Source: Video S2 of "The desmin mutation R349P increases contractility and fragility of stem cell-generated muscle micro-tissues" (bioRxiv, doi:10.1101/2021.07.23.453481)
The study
The authors grow three-dimensional muscle micro-tissues from mouse muscle stem cells (satellite cells) in a collagen-I/Matrigel network between two flexible PDMS pillars. They compare wild-type tissues with tissues carrying a heterozygous R349P mutation in desmin, a muscle intermediate filament protein. Pillar bending is used to measure force.

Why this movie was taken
It belongs to the electrical stimulation tests and shows a heterozygous mutant (Des wt/R349P) tissue. Stimulation consists of biphasic pulses (±10 V/cm, 5 ms per phase), given as single pulses at 1 Hz or as a tetanic train at 100 Hz lasting several seconds; when each is on in this file is not stated. Bright-field, one panel, no fluorescent markers. The tissue spans two pillars (500 µm diameter, 1.8 mm centre to centre), the large circles at left and right. The printed clock runs from 0:00:00 to 0:00:18, read as seconds; the paper gives 28 Hz for its bright-field sequences. Scale bar 250 µm. The tissue's age is not stated.

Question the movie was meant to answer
How does a desmin-mutant micro-tissue move, and does its structure change, during single-pulse and tetanic stimulation?

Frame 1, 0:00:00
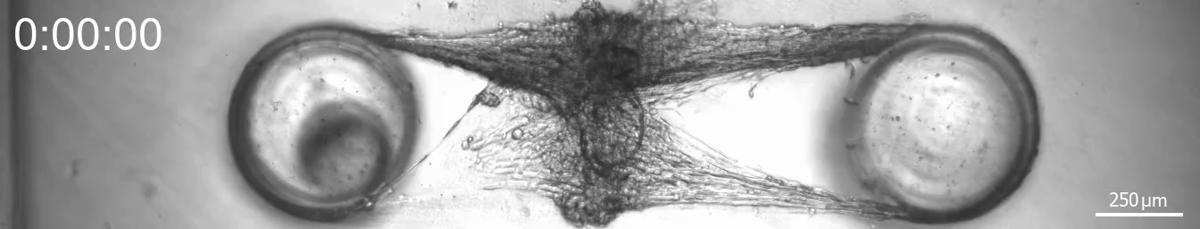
Myotubes grown from mouse satellite cells, together with the collagen-Matrigel network they have compacted, form a small muscle held between two flexible pillars. A pulse depolarises the myotubes, the sarcoplasmic reticulum releases calcium, and myosin pulls on actin. Single pulses should give separate twitches, while at 100 Hz calcium cannot be cleared between pulses, so twitches should fuse into a stronger, sustained pull. Desmin normally ties neighbouring Z-discs to each other and to the membrane, nuclei and mitochondria, and R349P disturbs that network. The experiment therefore asks whether mutant tissue can both generate this load and survive it.

The tissue is already under resting tension but carries it unevenly. Its straight, aligned bundles and inward-curving free edges suggest steady pull from actomyosin and stretched matrix. One dense flank runs from pillar to pillar through a thick central cell mass. The opposite flank reaches only the right pillar; toward the left it frays into loose fibres and rounded cells, and a single taut strand with spindle-shaped swellings, probably one or a few cells, crosses the gap. That arm may have torn earlier or never formed, and this frame cannot say which, nor blame the mutation. The thin strand looks like a weak point. A still frame cannot show contraction.

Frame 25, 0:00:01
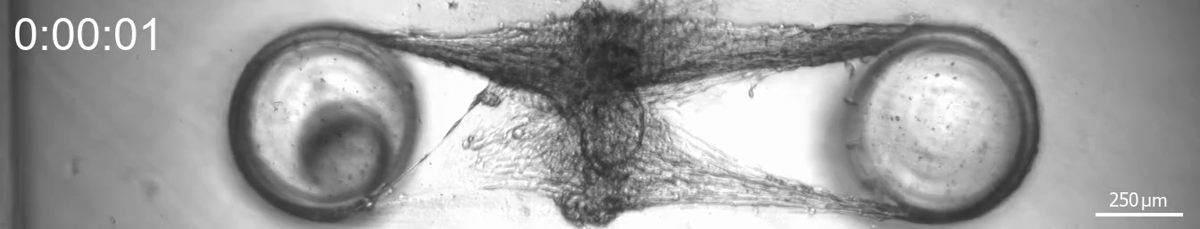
The mutant myotubes twitch at the very start, then rest. In the first few frames both pillars are bent toward each other, the left by about 27 µm and the right by about 21 µm, and one frame later only 3 to 5 µm remains. That return is faster than pillars normally recoil, so frames are probably missing here and neither the true peak nor the speed of this twitch can be read. Opposite movement of the two pillars still shows that the tissue itself shortened, as expected if calcium release briefly let myosin pull.

About half a second in, the pillars move inward again by only 1 to 2 µm while cells in the frayed left region jerk by about 5 µm. This may be a few myotubes firing on their own or a weak second response.

For the rest of the interval resting pull and pillar recoil are in balance, which gives a baseline. The thin strand on the left stays straight and connected. The final image softens the fine fibre texture without moving any edge, so this is image quality and not contraction.

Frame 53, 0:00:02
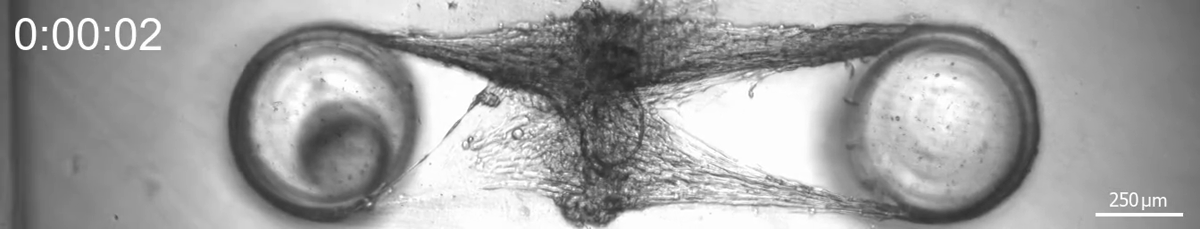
The mutant myotubes give one strong twitch early in this interval, then relax. Both pillars bend toward each other within about 70 ms, the left by roughly 46 µm and the right by 34 µm, which means the tissue shortens and the stage is not drifting. Half of that movement is gone about 70 ms after the peak, and by about a fifth of a second only 3 µm remains.

This timing fits a single pulse: calcium released from the sarcoplasmic reticulum lets myosin pull, then calcium pumps clear it while the bent pillars re-stretch the tissue. The pulse itself is not marked, so a spontaneous twitch remains possible. With desmin R349P, excitation-contraction coupling and force transfer to the pillars still work well enough for large visible shortening, but without wild-type tissue this does not show normal strength.

Half a second after the twitch a faint second movement, 1 to 2 µm at the pillars, repeats the one in the first second. Probably a minority of myotubes fires late. The pillars, frayed flank and thin strand end where they began, so this twitch causes no visible damage.

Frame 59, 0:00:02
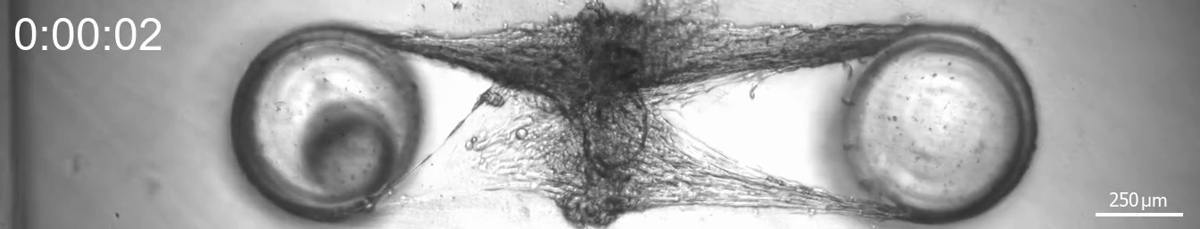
The myotubes twitch again, about a second after the previous twitch and just as hard. Within about 70 ms the left pillar bends inward by roughly 46 µm and the right by 34 µm; they hold near peak for one frame, then recoil over the next 100 ms or so. About 10 µm of bending remains at the end, so relaxation is incomplete. A fast rise and slower fall fit a brief calcium pulse followed by reuptake and cross-bridge release.

The tissue does not shorten evenly. The outer part of the left arm, with its cell cluster, rides inward almost as far as its pillar, so it acts mainly as a tether. Movement then falls off steadily through the thick central mass and along the right arm, with a nearly stationary point just to the right of the mass. Most of the shortening is therefore generated by the central body and the right arm. The thin strand stays attached, and no tear appears.

Equal size and a spacing of about one second fit pacing at 1 Hz better than spontaneous firing.

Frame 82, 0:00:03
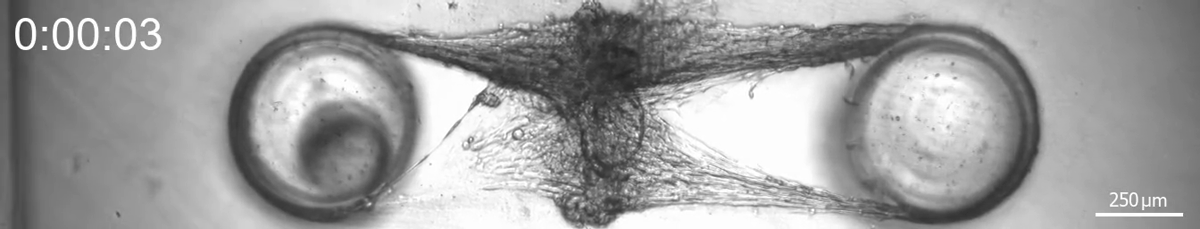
The myotubes finish relaxing and then stay nearly quiet, as expected between single pulses. Both pillars recoil outward by about 10 µm each, the shortening left over from the strong twitch. Most of this occurs in the first 0.1 s and it is essentially complete by about a quarter of a second. The slowing tail probably combines calcium reuptake into the sarcoplasmic reticulum, release of the last cross-bridges, and viscous drag in the collagen-Matrigel network, which bright-field cannot separate.

The pillars act as springs, re-stretching the tissue until it again balances their bending. No sustained contracture remains, so the mutant myotubes can switch off after a large twitch. No second strong twitch appears, which fits pacing near 1 Hz. About half a second after the twitch the pillars dip inward by only 1 to 2 µm and cells in the frayed region jerk slightly, the third time this has followed a large twitch. A few myotubes firing late could cause it, though a vibration of the tissue is not excluded.

The left-hand strand is pulled back out with its pillar and stays attached, and the frayed flank regains its resting shape without visible tearing.

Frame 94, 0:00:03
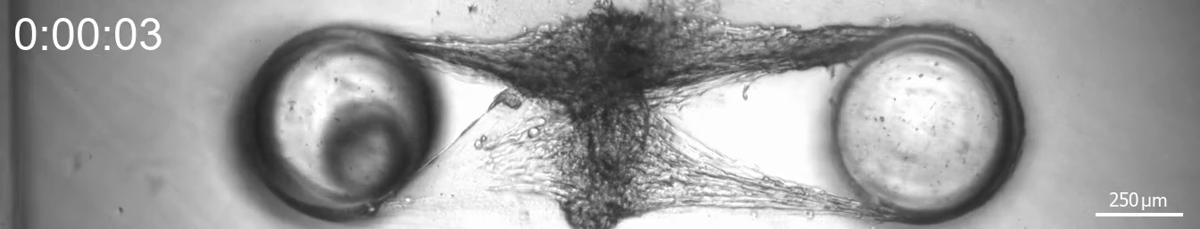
The myotubes contract twice in quick succession, with near-complete relaxation between. The first twitch draws the left pillar in by about 47 µm and the right by 36 µm, the same as the previous two and again about a second after the last, so single-pulse strength is steady and pacing at 1 Hz is now convincing. The pillars recoil to within a few micrometres of rest in about a quarter of a second, so calcium and cross-bridges had largely cleared and the twitches do not fuse.

The second pull starts only about 0.36 s after the first. By the last frame it has already bent the left pillar by roughly 65 µm and the right by 47 µm, more than any single twitch, and it is still rising. A pull that arrives early and overshoots the twitch peak is probably the start of a tetanus, which only sustained bending would confirm.

The left arm and its cells travel with their pillar, the central mass is drawn toward the right, and the strand remains connected. No tear is visible under this larger load.

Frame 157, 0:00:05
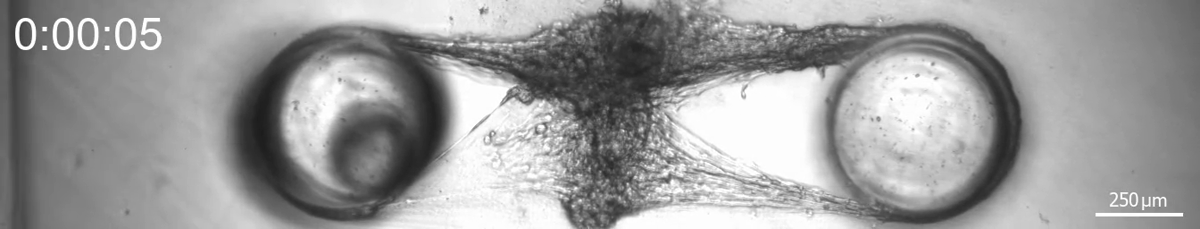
The myotubes now hold a sustained contraction, so the last pull of the previous interval was most likely the start of a tetanus. Within about 0.4 s the left pillar reaches roughly 95 µm of inward bending and the right 63 µm, about twice a single twitch. At 100 Hz the next pulse arrives before calcium is cleared, so calcium probably stays high and cross-bridges keep cycling. A contracture could look similar; prompt relaxation when stimulation ends would argue against it.

The plateau sags almost at once. Over the next 1.8 s the left pillar drifts out by about 8 µm and the right by 6 µm, nearly a tenth of the pull, smoothly and without a jump. Meanwhile the left arm's cell cluster and the rounded cells keep moving 7 to 8 µm toward the centre although their pillar is moving away. The stretch between them and the pillar must therefore be lengthening, so yielding of fibres, matrix or attachments near the pillar probably contributes to the sag, along with any fatigue. The strand remains in line, and no open tear appears.

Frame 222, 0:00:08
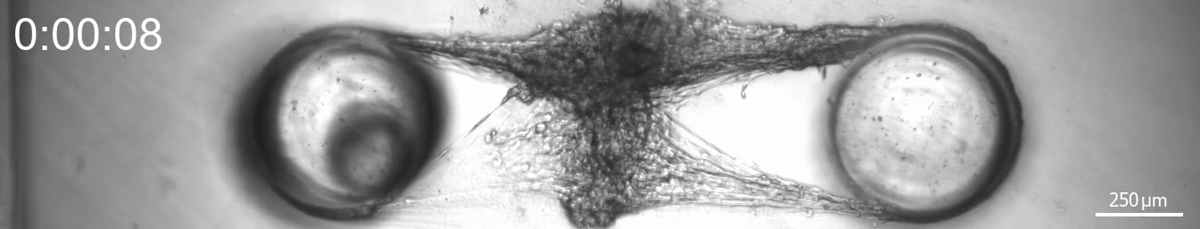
The myotubes keep up the fused contraction for another 2.3 s, but the pull goes on easing. The left pillar creeps outward by about 8 µm and the right by about 5 µm, little by little rather than in a step, so the sag that began right after the peak continues more slowly. Roughly five sixths of the peak bending is still held, and there are no separate twitches.

Because both pillars slacken in proportion, total force is falling and the tissue is not merely sliding sideways. Less calcium release per pulse, fewer force-producing cross-bridges, or yielding of fibres and matrix could each explain it. A sudden tear through the load-bearing flank should instead make a pillar jump outward, and neither does.

The cells of the left arm still creep inward by 2 to 3 µm, so the segment next to the left pillar keeps lengthening. The dense flank stays continuous and the strand's swellings stay in line. Relaxation has not begun, so tetanus versus contracture is still untested.

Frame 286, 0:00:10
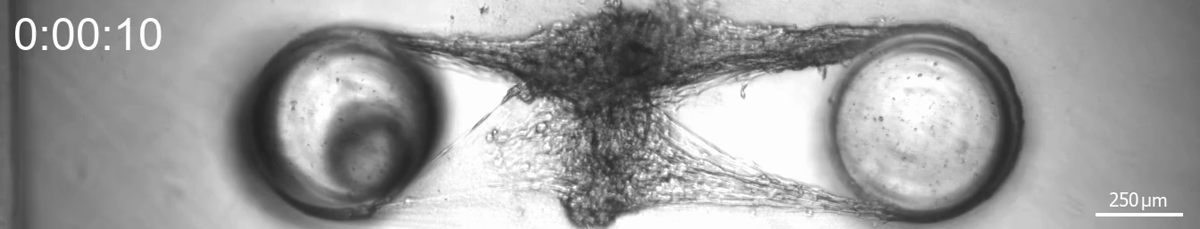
The myotubes hold the fused contraction for about 2.3 s more, so they have now pulled continuously for roughly seven. The left pillar drifts outward by about 4 µm and the right by 2 to 3 µm, half the drift of the previous interval, so the decline is levelling off. About four fifths of the peak bending remains. Calcium release and ATP supply must still be sufficient to keep most cross-bridges cycling. A decline that slows under load looks more like yielding tissue settling to a new length than like progressive fatigue, which would tend to continue, but pillar bending alone cannot separate them.

The rounded cells and the cluster of the left arm creep inward by another 2 to 4 µm, so the lengthening next to the left pillar has slowed without quite stopping. The dense flank stays continuous. The strand's two swellings stay in line at the same spacing, although the one nearer the pillar is losing contrast, as if it were leaving focus. Bright-field cannot show sarcomere damage. Relaxation has still not begun, so contracture is not excluded.

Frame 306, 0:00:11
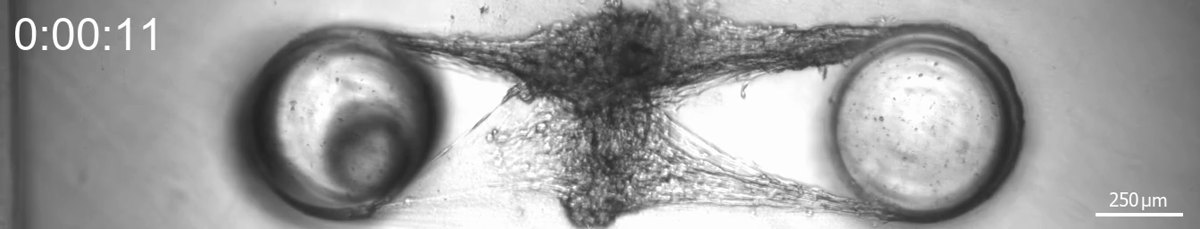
The myotubes keep holding the fused contraction, with almost no change over this further 0.7 s. Both pillars stay bent inward to within about 1 to 2 µm, and neither the central mass nor the frayed left region shifts. The outward drift has therefore nearly run out after about seven and a half seconds of pull, leaving the tissue steady at about four fifths of its peak bending. Calcium release and cross-bridge cycling are probably keeping pace with the pulses at this level.

The dense flank remains continuous, and the tissue shows no open tear under load. The strand's swellings keep their spacing, while the fine link between them is now hard to see against the bright gap. Without relaxation, a steady hold cannot yet separate tetanus from contracture.

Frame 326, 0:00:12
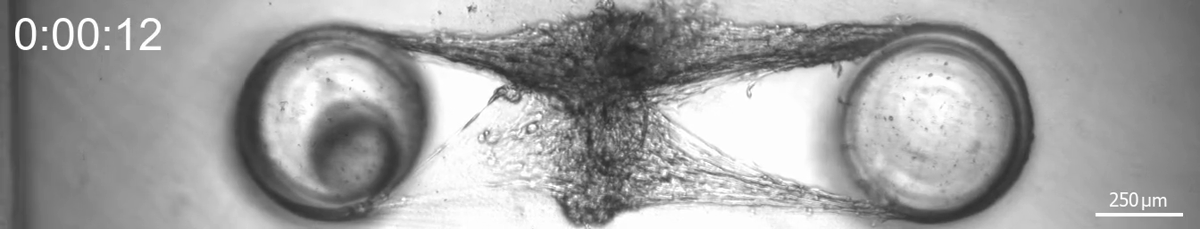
The myotubes let go at last: both pillars spring outward, the left by about 50 µm and the right by about 30 µm. Most of this happens within about 0.15 s. Such prompt release makes a contracture unlikely and supports a tetanus whose pulse train has just ended, although no stimulus marker confirms this. Calcium is probably being pumped back into the sarcoplasmic reticulum and cross-bridges are detaching.

About 0.6 s after release the myotubes already twitch again, drawing the left pillar in by roughly 12 µm and the right by 9 µm before recoiling. That is only a quarter of the twitches before the tetanus, so calcium release, calcium sensitivity, the number of responding myotubes or force transfer is depressed.

Recoil is incomplete. Just before that twitch the left pillar still sits about 23 µm and the right 17 µm inward of their original rest, and the cells of the left arm remain 35 to 50 µm inward, further than their pillar. The end of the left arm has therefore lengthened under load. The dense flank stays continuous. The strand's link between its swellings has faded, but the swellings keep their spacing; cut ends would pull apart, so slack or loss of focus fits better than a break there.

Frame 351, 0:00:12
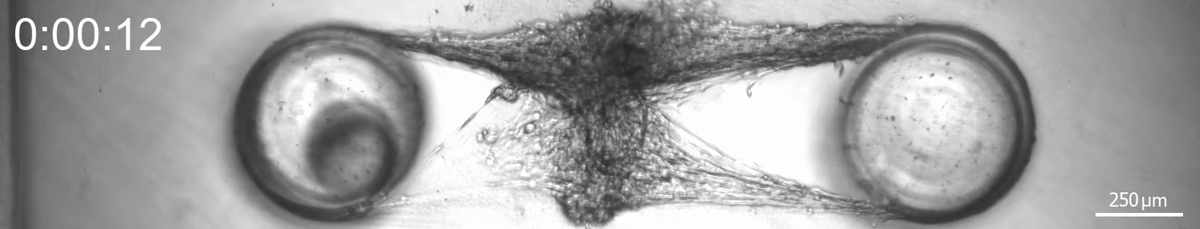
The myotubes finish the small twitch and then rest, while the tissue keeps recovering slowly. The left pillar moves outward by about 7 µm and the right by about 5 µm over roughly 0.9 s. The first half of this is the quick tail of the twitch; the rest is a slow creep that is still going on when the interval ends. No second twitch appears, which is expected if single pulses at about 1 Hz have resumed.

Before the tetanus the pillars settled within about a quarter of a second, so this longer creep follows the sustained load. Slow viscoelastic recovery of the collagen-Matrigel network could explain it. So could calcium still being cleared after a long train, as in other muscles, where relaxation slows after a tetanus. Bright-field cannot separate the two.

The left pillar still rests about 19 µm and the right 14 µm further in than at the start, so residual active tension or rearranged matrix is holding the tissue short. The left-hand cells remain displaced toward the centre by more than their pillar. The dense flank stays continuous.

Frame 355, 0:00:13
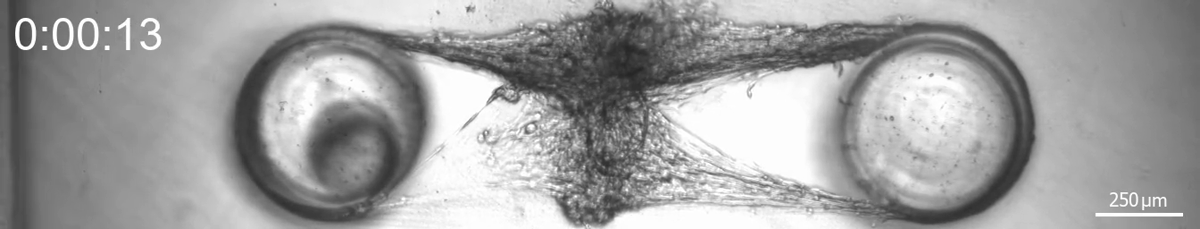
The mutant myotubes twitch a second time after the tetanus, one second after the first. The left pillar moves inward by about 16 µm, mostly within one frame, and the right by about 11 µm. Both then recoil, and within about 70 ms of the peak only some 4 µm of the left pillar's movement remains. This quick reversal shows that calcium release and reuptake are again fast enough for a discrete twitch, so the slow creep seen between twitches more likely reflects matrix recovery than badly slowed calcium clearance.

The twitch is slightly larger than the first one after the tetanus but only about a third of those before it. Depressed calcium release or sensitivity, recruitment of fewer myotubes, or less effective force transfer through a left arm that has yielded could explain this.

The one-second spacing favours resumed single pulses over spontaneous firing. The strand's swellings follow the pillar's movement and the dense flank shows no tear.

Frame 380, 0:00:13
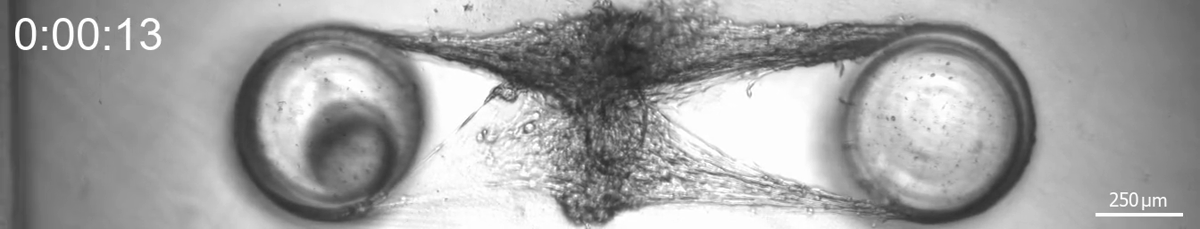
The myotubes complete their relaxation from the last twitch and then rest. The left pillar recoils outward by about 6 µm, most of it within the first 0.15 s, and the right by about 4 µm. This short tail resembles the one after the strong twitches before the tetanus, so calcium clearance and cross-bridge release probably remain brisk after the long contraction.

No second twitch is seen, which fits single pulses about a second apart.

Underneath the twitches the tissue is still lengthening slowly. The left pillar settles at about 17 µm and the right at 13 µm inward of their original rest, each 1 to 2 µm further out than before this twitch. Recovery after the tetanus is therefore continuing but slowing, as expected for viscoelastic matrix or for a small residual contraction fading away. The frayed cells, strand and dense flank keep their arrangement.

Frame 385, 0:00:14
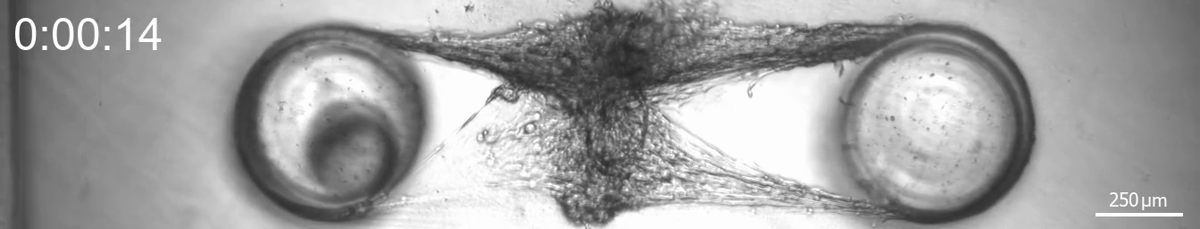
The mutant myotubes twitch again, one second after the previous twitch. A third regular interval makes resumed single pulses at about 1 Hz much more likely than spontaneous firing.

The left pillar is drawn inward by about 16 µm, mostly within one frame, holds near peak for about one more frame, then recoils, with only 2 to 3 µm left by the end. The right pillar moves inward by about 12 µm. This fast rise and slower fall again fit a short calcium pulse followed by reuptake and cross-bridge release.

The twitch matches the last one and its peak is well captured, so a missed peak cannot explain the small twitches after the tetanus. Reduced calcium release or sensitivity, fewer responding myotubes or some loss of force transfer all remain possible. The dense flank stays continuous, so a tear through the main load path does not explain the smaller pull, but the lengthened end of the left arm might contribute.

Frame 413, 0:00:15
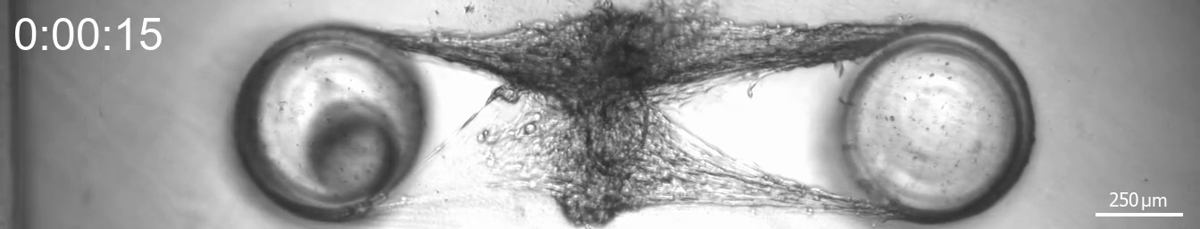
The myotubes finish relaxing from the last twitch, rest for about 0.8 s, and twitch once more as this interval ends. The left pillar first recoils by about 3 µm and holds almost still, so calcium reuptake and cross-bridge release again bring the muscle back to a stable resting length, about 16 µm inward of its original one.

The new twitch, one second after the last, draws the left pillar in by about 20 µm and the right by 14 µm, then recoils to about 5 µm within 0.1 s. It is larger than the earlier ones after the tetanus, which were about 12 to 16 µm on the left, so the response is beginning to recover. Part of this growth comes from the falling resting tension: the pillars' innermost position hardly changes from twitch to twitch, while the level they start from moves outward. Recovery of activation and fading of a residual contraction are both possible.

The regular spacing fits 1 Hz pacing. The frayed cells and dense flank move with the pillars and show no tear.

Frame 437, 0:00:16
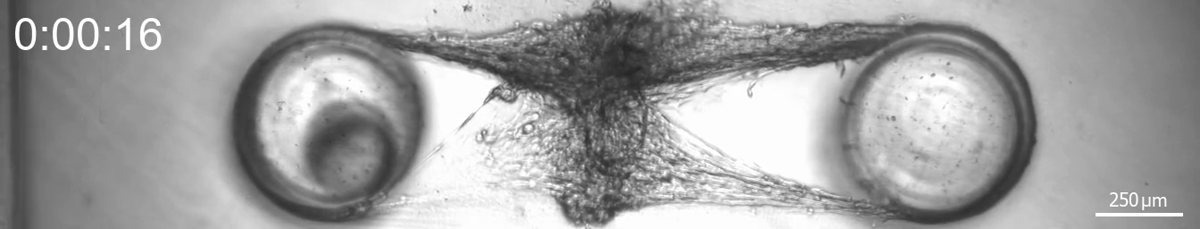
The mutant myotubes finish another relaxation and then rest. The left pillar recoils outward by about 6 µm and the right by about 4 µm, mostly within the first 0.25 s, and then both hold nearly still for more than half a second. This is the tail of the twitch that ended the last interval, probably late calcium reuptake, the last cross-bridges letting go and viscous drag in the matrix.

The repeated pattern of pull, short tail and quiet rest fits pacing near 1 Hz. Calcium clearance and cross-bridge release are complete enough between pulses that tension does not build up. On the contrary, the left pillar settles about 1 µm further out than before that twitch, so the slow recovery of resting length continues, though it has nearly levelled off at about 15 µm of remaining bending.

The left-hand cells remain displaced toward the centre by more than their pillar. Their arrangement and the dense flank do not otherwise change.

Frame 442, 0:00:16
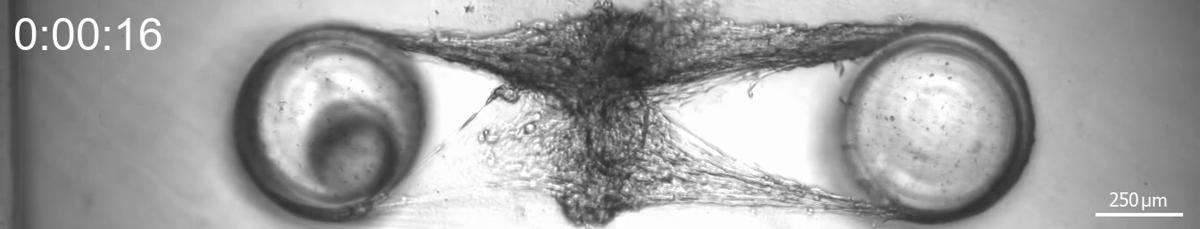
The mutant myotubes twitch again, one second after the last. Both pillars bend toward each other over about 70 ms, the left by about 22 µm and the right by 16 µm. They begin recoiling by the next frame, and about 0.1 s after the peak the left is only some 5 µm from rest. Another brief calcium pulse followed by reuptake would produce this time course.

The pull is the largest since the tetanus and nearly twice the first one after it, so the response is recovering over a few seconds. It still reaches only about half of the 46 µm seen before. Depressed calcium release or sensitivity, fewer responding myotubes or poorer force transfer remain possible. The outer left arm again rides almost rigidly with its pillar while the central body and right arm shorten, as before the tetanus, so the same parts of the tissue are doing the work, only less strongly. The dense flank stays continuous.

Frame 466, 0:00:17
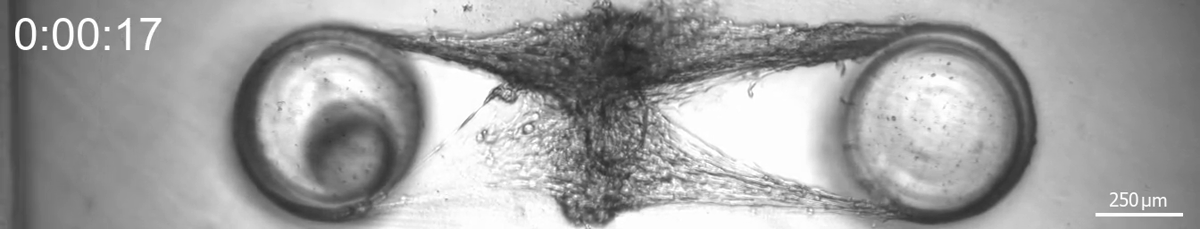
The mutant myotubes finish relaxing from the last twitch and then rest. The left pillar recoils outward by about 6 µm and the right by about 4 µm, mostly within the first 0.3 s, then both hold still for about half a second. This repeats the earlier pattern after the tetanus, so the tail probably again reflects late calcium reuptake, the last cross-bridges letting go and viscous drag in the matrix.

The muscle stays quiet for nearly a second after that twitch's peak, which fits pacing near 1 Hz. The next pulse would be due about now, so this rest cannot show whether stimulation has ended.

Resting tension is close to steady, with the left pillar still about 15 µm inward of where it began and drifting out by less than 1 µm. The frayed cells, swellings of the strand and dense flank keep their new arrangement. Sarcomere-level damage would not be seen in bright-field.

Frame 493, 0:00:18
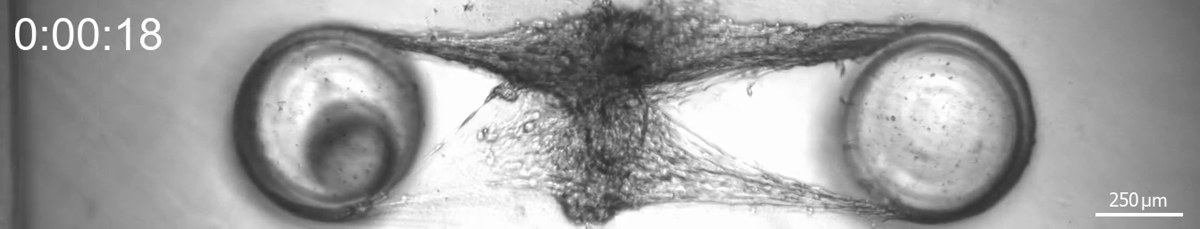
The mutant myotubes twitch at the start of this interval, on time for 1 Hz pacing, and then rest for most of it. The left pillar is drawn in by about 22 µm and the right by 16 µm, nearly all within one frame, then both recoil with the usual short tail. In the last frame they have begun to move inward again by 2 to 3 µm, probably the onset of the next twitch. Stimulation is therefore still on and the tissue still answers each pulse.

This twitch equals the previous one, so recovery is slowing at about half the original size. Between twitches the left pillar rests about 14 µm and the right about 11 µm inward of their starting positions, so the tissue has not returned to its original length.

The cells of the left arm remain 30 to 40 µm closer to the centre, further than their pillar, so the end of this arm stays lengthened after the tetanus. The thick flank is continuous. Whether desmin R349P weakened force transfer or damaged sarcomeres cannot be judged from this tissue alone or at this resolution.

